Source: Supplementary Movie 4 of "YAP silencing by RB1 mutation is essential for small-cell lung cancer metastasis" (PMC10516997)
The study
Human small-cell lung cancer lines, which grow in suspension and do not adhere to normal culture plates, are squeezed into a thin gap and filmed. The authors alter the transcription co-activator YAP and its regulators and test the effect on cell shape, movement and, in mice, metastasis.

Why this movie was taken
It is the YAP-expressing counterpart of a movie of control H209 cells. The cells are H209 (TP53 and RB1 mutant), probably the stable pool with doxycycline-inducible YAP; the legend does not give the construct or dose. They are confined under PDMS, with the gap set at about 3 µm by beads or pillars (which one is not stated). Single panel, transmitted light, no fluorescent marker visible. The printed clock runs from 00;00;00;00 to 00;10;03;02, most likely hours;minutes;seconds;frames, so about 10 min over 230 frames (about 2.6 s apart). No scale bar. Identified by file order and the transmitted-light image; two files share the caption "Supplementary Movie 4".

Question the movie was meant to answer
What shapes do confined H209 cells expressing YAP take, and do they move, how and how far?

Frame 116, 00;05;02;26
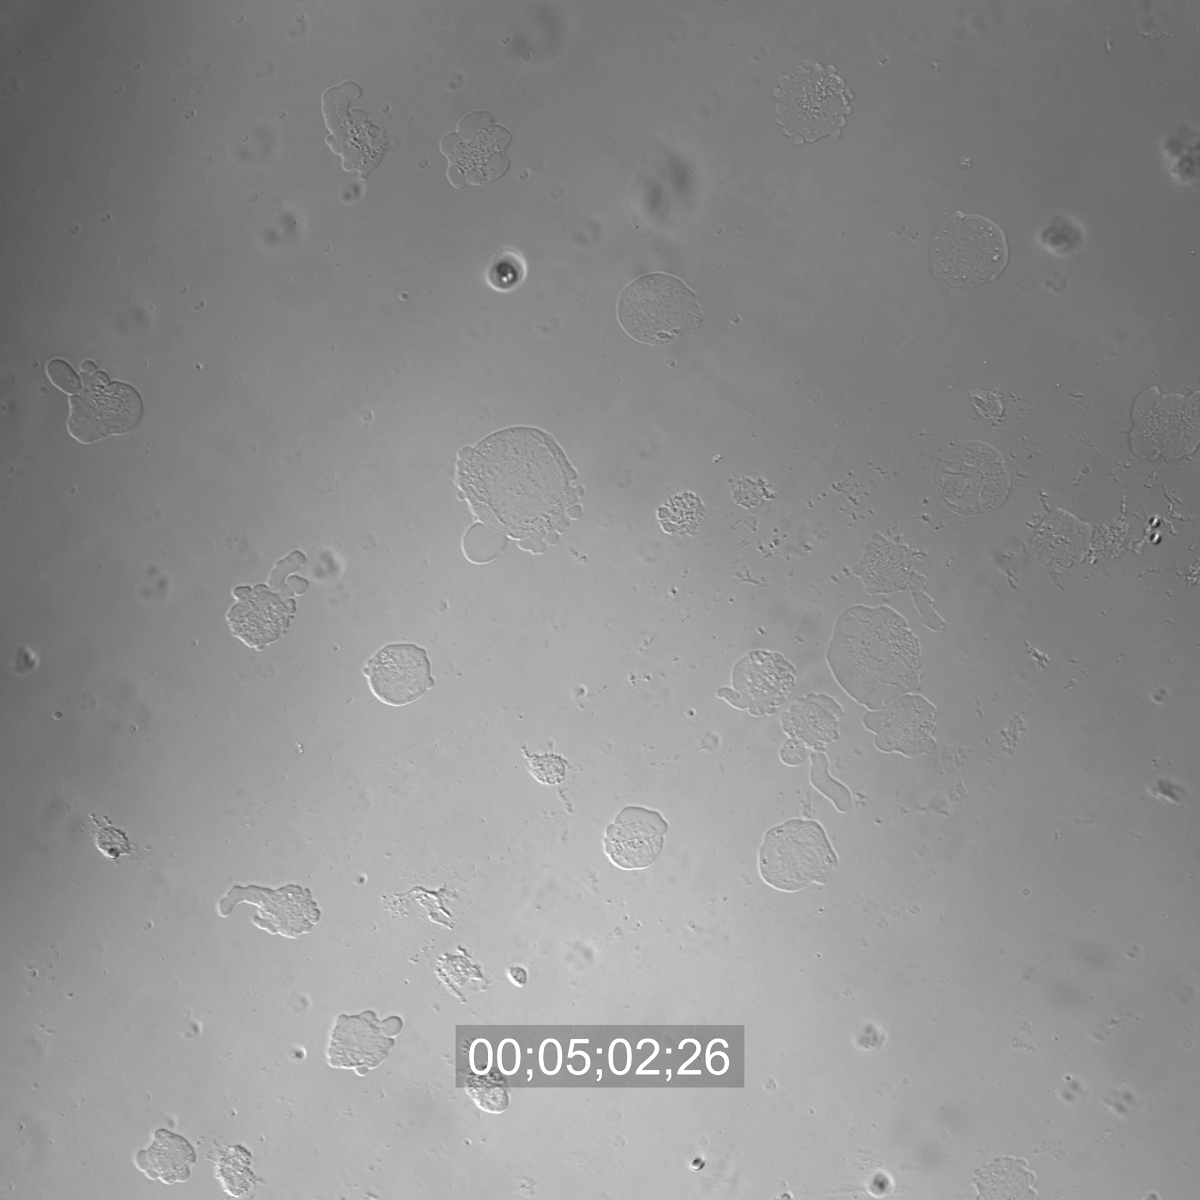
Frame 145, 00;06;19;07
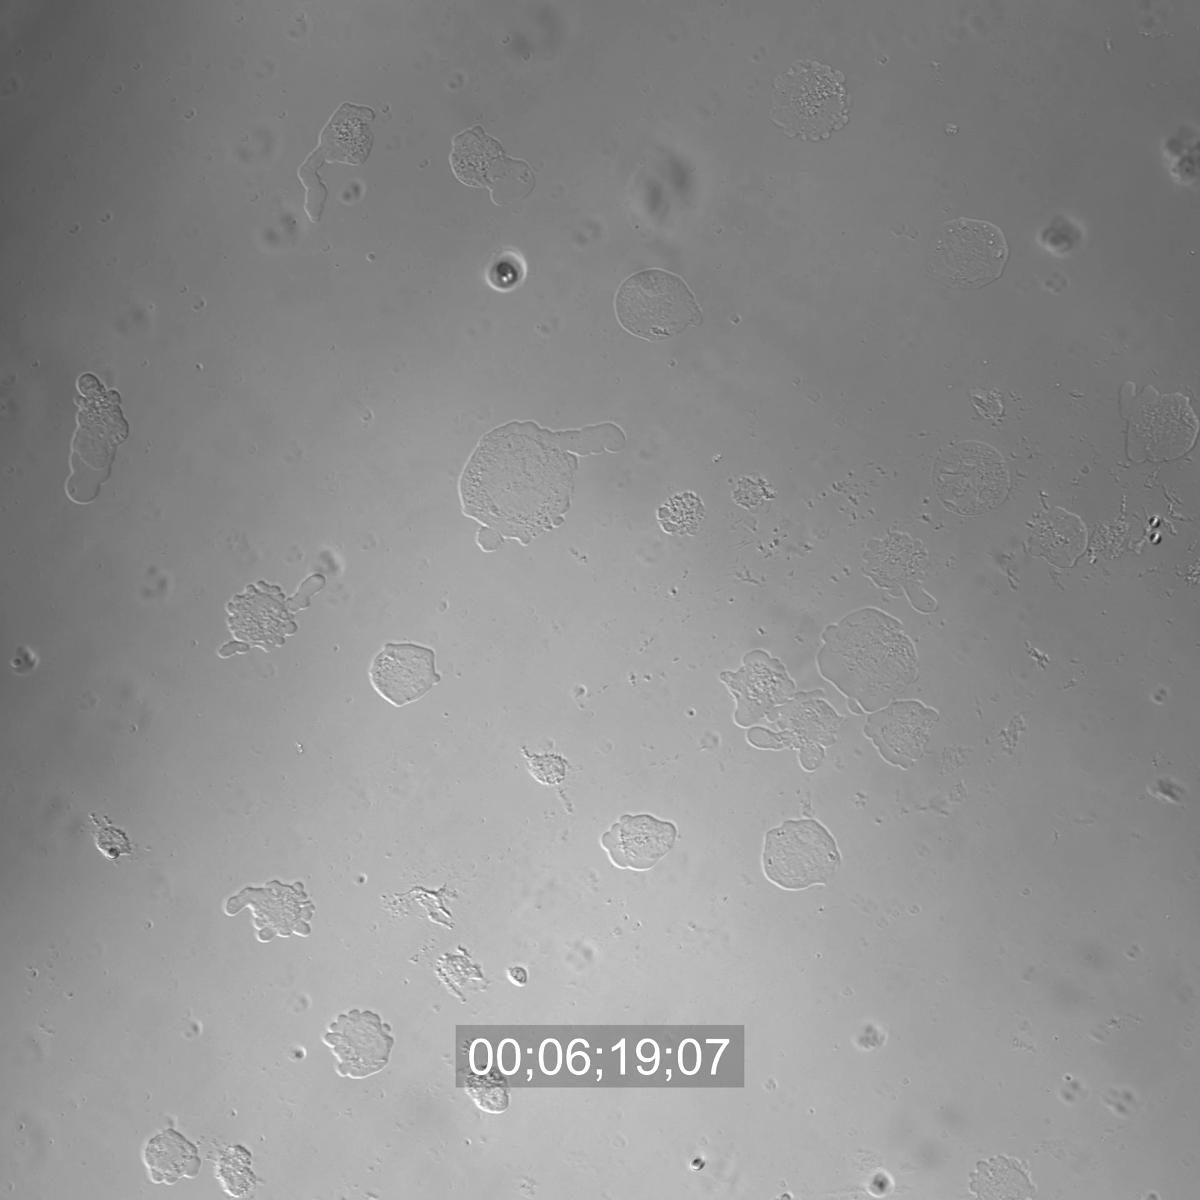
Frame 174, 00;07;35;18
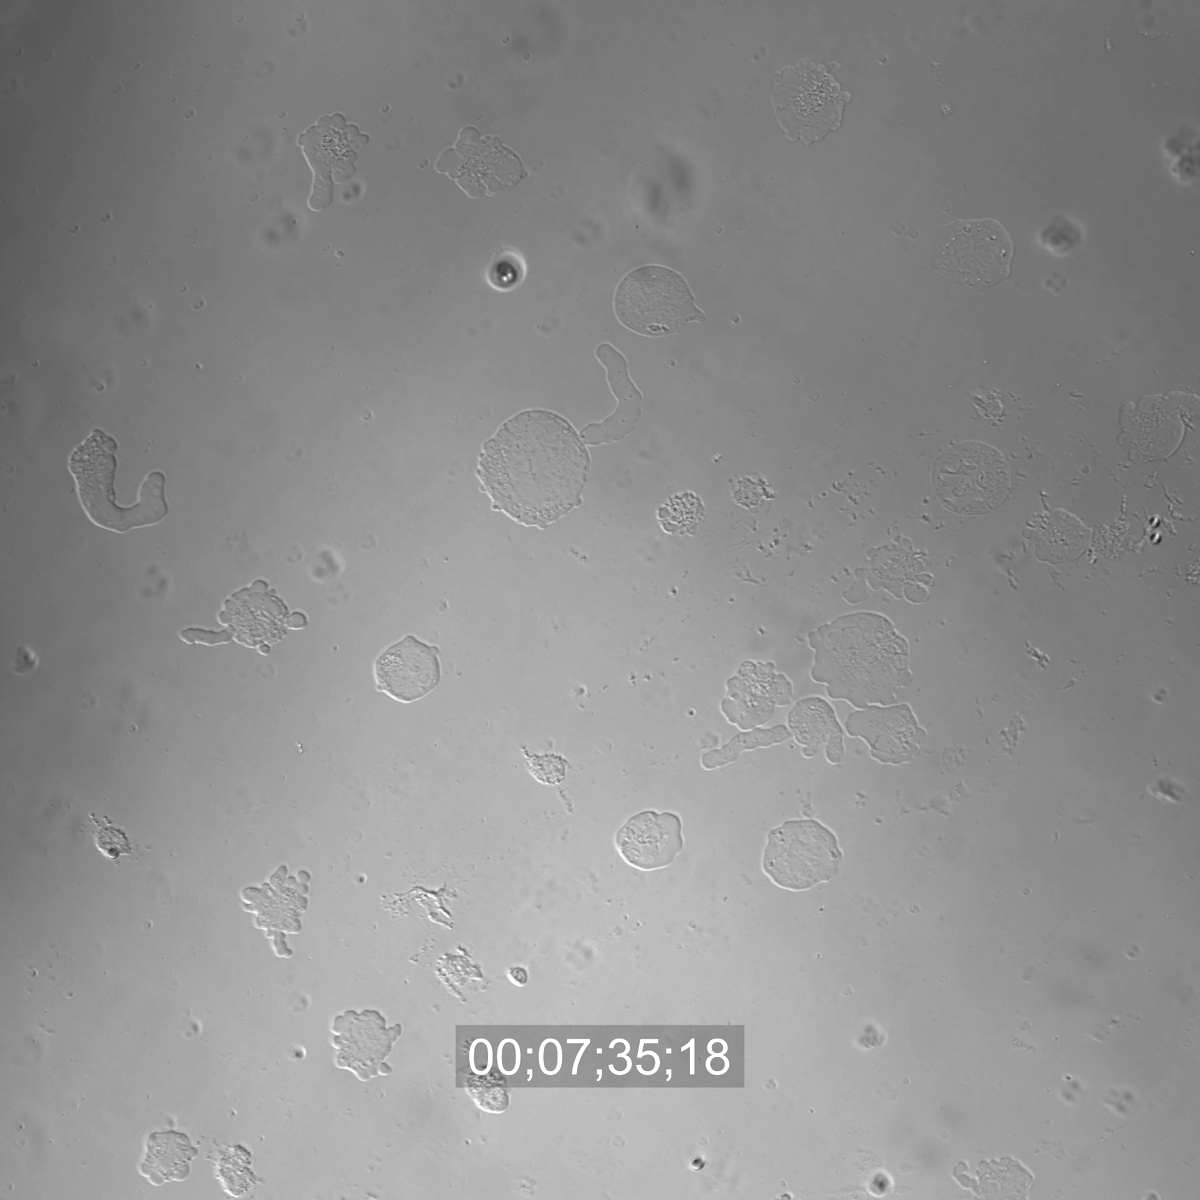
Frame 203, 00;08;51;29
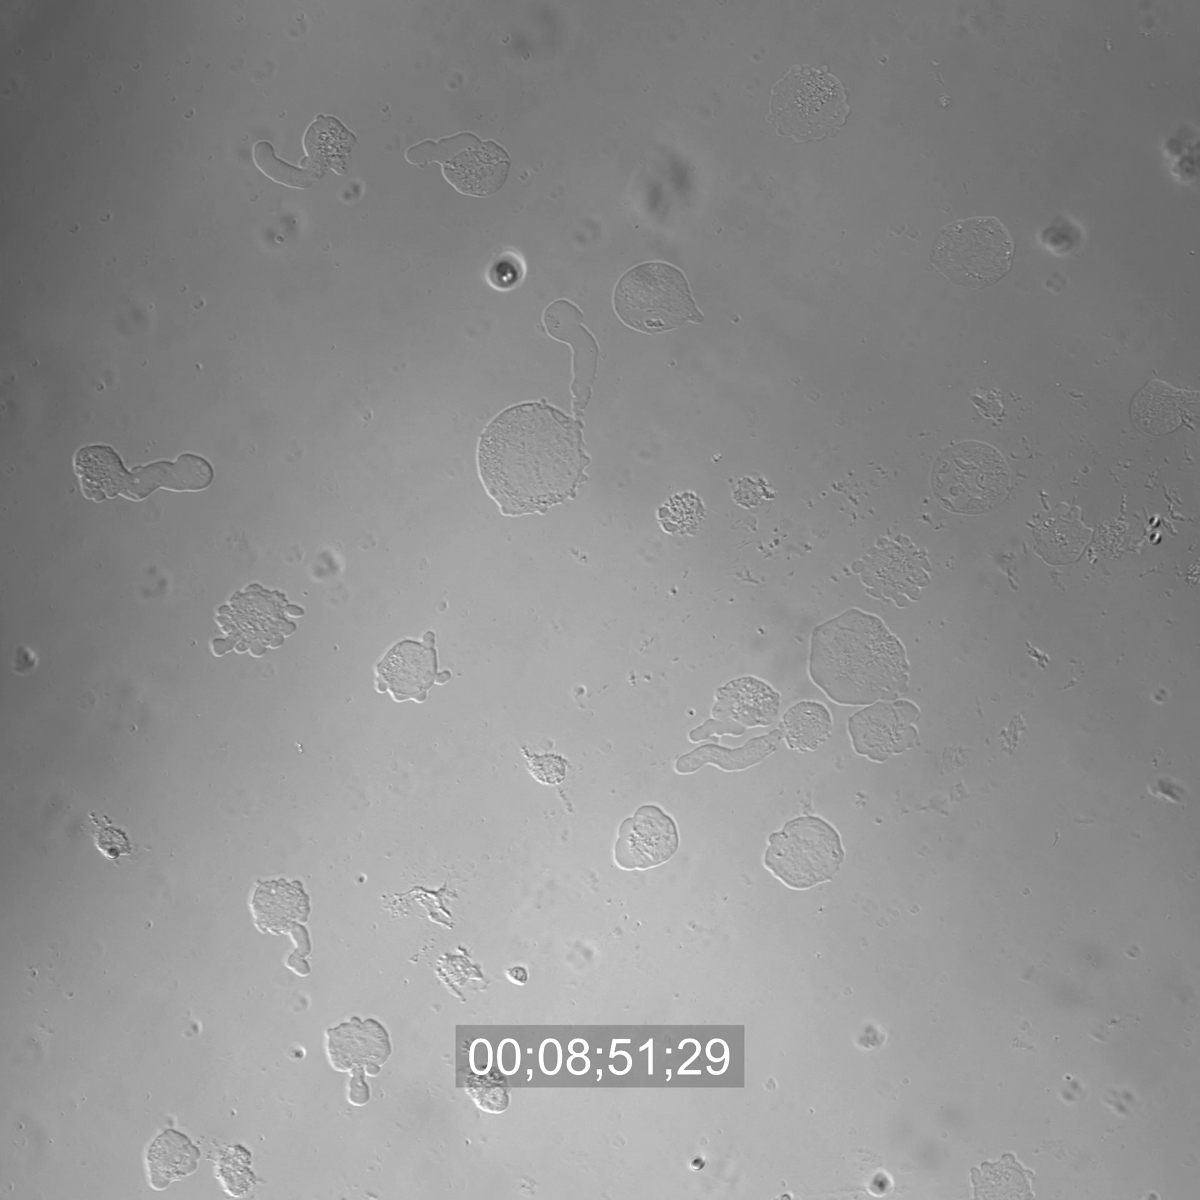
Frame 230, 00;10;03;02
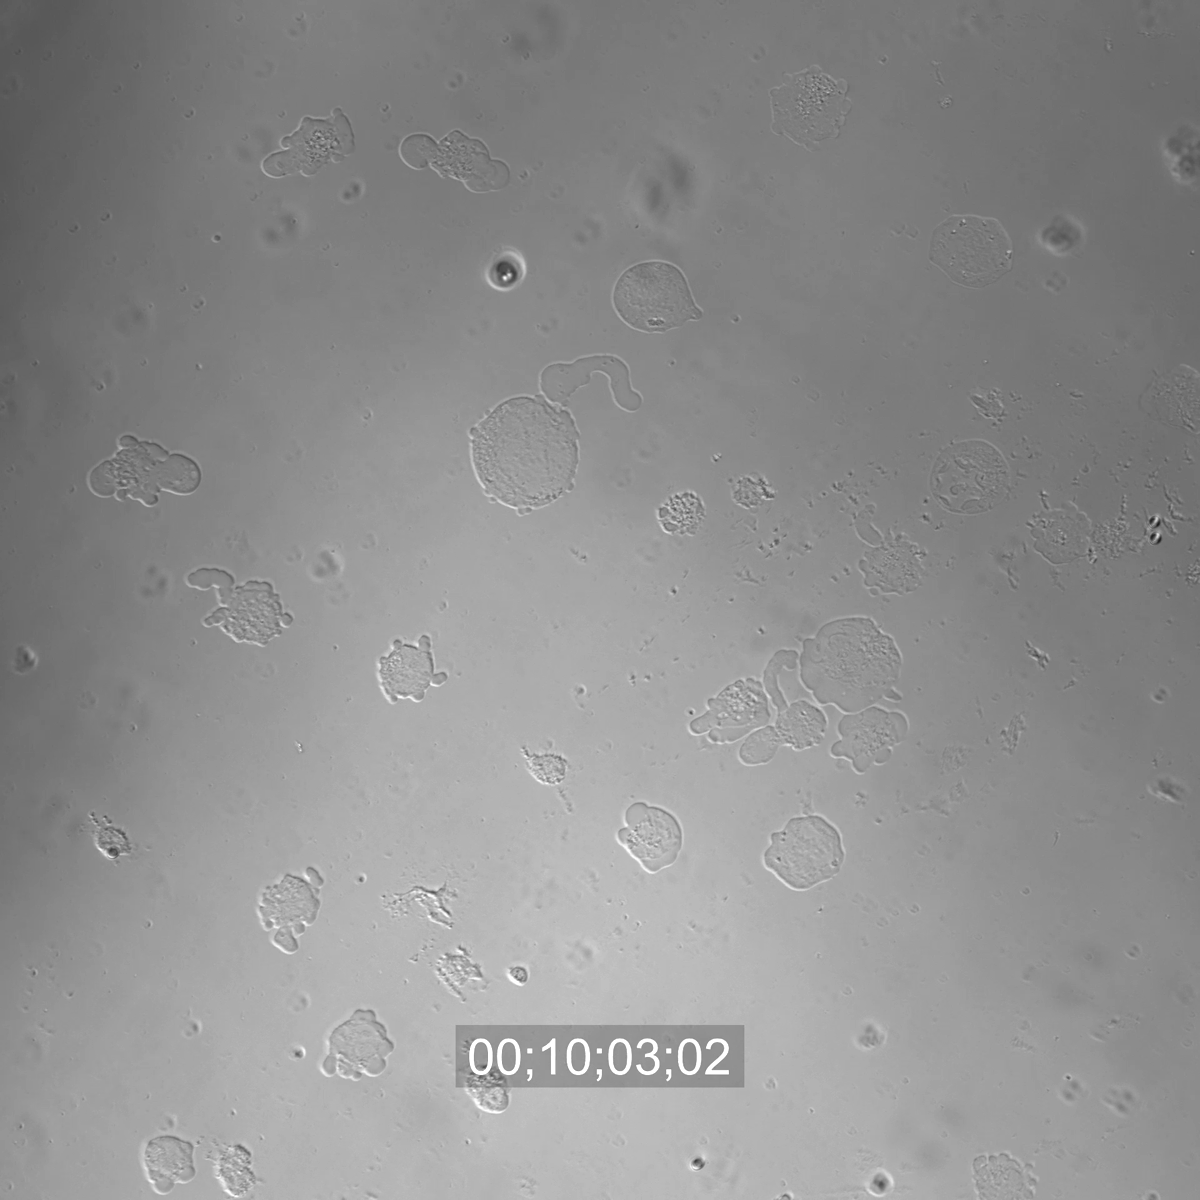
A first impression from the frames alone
Body translocation occurs only while the lobe neck is absent: the neck may gate migration. Seen: the cell becomes one continuous tube around 6:30, a transverse arc fades after about 7:06, and the granular rear then withdraws by nearly a body width. When a neck reappears by 8:51 the rear slows while the front still extends. The giant cell keeps a narrow neck and its body barely follows a much longer lobe. Inference: persistent cortex at the neck may block organelles or the nucleus, so lobes grow without carrying the body. YAP could act here, through neck contractility, instead of on bleb formation.

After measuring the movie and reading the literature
A narrow neck does not bar cell movement
One squeezed cancer cell pulls its back forward by about a body width, but mostly before an internal arc fades, and a control cell passes most of its area through a neck that never widens, so an open neck is not required for movement.

What cannot be tested here comes first. A claim that YAP acts through neck contractility needs neck width against rear speed in many YAP and control cells, a nuclear or cortical label, and a perturbation. I measured one YAP cell in detail, one giant YAP cell coarsely and one control cell. No marker is present, so cause is untested.

The far-left cell does become a tube crossed by a thin arc, and its granular rear does end up about one cell width further on. The order is the reverse of the one proposed. The rear edge moves about 51 px between frames 143 and 168, roughly 46 px per minute, and 78% of its withdrawal is complete by then. The arc is detectable in 8 of 8 samples from frames 146 to 165 and in 0 of 5 from 168 to 180. Afterwards the rear slows to about 13 px per minute. The arc also travels 40 px with the body, so it is not a fixed barrier. It could be old bleb-base cortex or the edge of the nucleus.

In this cell the width of the passage does not follow granular movement: rho 0.11, circular-shift p 0.64. It was widest, 42-46 px, during slow motion and 32-37 px at the fastest. Two results go the other way. Whole-cell centroid speed rises with width (rho 0.42, shift p 0.07), though this includes lobe growth. And the giant cell, the one YAP cell with a really tight neck that I followed, holds a long lobe and barely moves. Its body is about twice the area of the far-left cell, so size is an equal candidate.

The clearest test is one control H209 cell. Its neck stays at 20-24 px while the share of area behind it falls from 0.68 at frame 9 to 0.14 at frame 37, with total area nearly constant (same with another segmentation). Cell contents therefore pass a narrow neck that does not open first. This refutes an absolute gate; it does not exclude a graded or YAP-specific one.

The paper's Fig. 2, Supplementary Fig. 2 and the text passages I read report speed, amoeboid fraction and actin polarity, not necks. Necked, migrating confined cells whose neck slows diffusion and whose organelles stay in the body are already described (PMC4522647), as are long unretracted necks with failed migration after ADF/cofilin loss (PMC8253594). I read this as ordinary bleb-based movement, with rear contraction as an inference, and score it low.

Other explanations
(1) Open neck required for body movement, in general: contradicted by 1 of 1 control cell and by the event order; about 0.03. (2) Graded or YAP-specific restriction by a tight neck: for, giant cell (1 of 1 with tight neck barely moves) and centroid rho 0.42; against, granular speed rho 0.11 and no tight-necked moving or resting YAP cells counted beyond the giant cell; about 0.1. (3) Giant cell stays because its body is large (about 11,000-14,000 px against about 5,800 px for the whole far-left cell): plausible, about 0.5, untested. (4) Arc is old bleb-base cortex (about 0.5) or the front edge of the nucleus (about 0.4): smooth oval zone behind it at f136-145; no marker. (5) Repeated-frame or compression artefact: about 0.01; the changes span many distinct images.

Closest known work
Nearest: PMC4522647 (opened by keyword): confined melanoma cells move with a leader bleb joined by a thin myosin-rich neck; membranous organelles stay largely in the body, the nucleus is generally excluded, and the neck slows diffusion. Same: neck as a partial barrier. Differs: those necked cells are the migrating form. PMC8253594 (opened by keyword): myosin and cofilin-1 at leader bleb necks; ADF plus cofilin-1 loss gives elongated necks, unretracted blebs and loss of migration. Same: resembles the giant cell. Differs: melanoma and A549 cells, no YAP. PMC11068741 (opened by keyword): monocyte migration correlates with rear contraction. PMC4328143: search abstract only, not opened. Left as new: nothing established; only that these necked cells are H209 with or without YAP.

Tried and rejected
Generic tracker on four control seeds: identities swapped (two 'round' tracks and the left track jumped; two seeds ended on the same cell), so those correlations are discarded; they were weak and mixed in sign (granular rho 0.32, 0.20, -0.24, -0.19). First control segmentation used heavy closing and its neck finder failed in several frames after f40; repeated with light closing for f9-37, same result. The ordinary p value of 3e-7 for centroid speed ignores autocorrelation and is replaced by the circular-shift p. Neck width at f23-27 is wrong (hole in mask). Giant-cell body centre is unreliable before about f20 and when a lobe lies against it (f91-141). No scale bar, so px/min is not compared between movies. Not run: neck width against speed across many YAP and control cells; neck ablation or ROCK inhibition cannot be done from a movie.

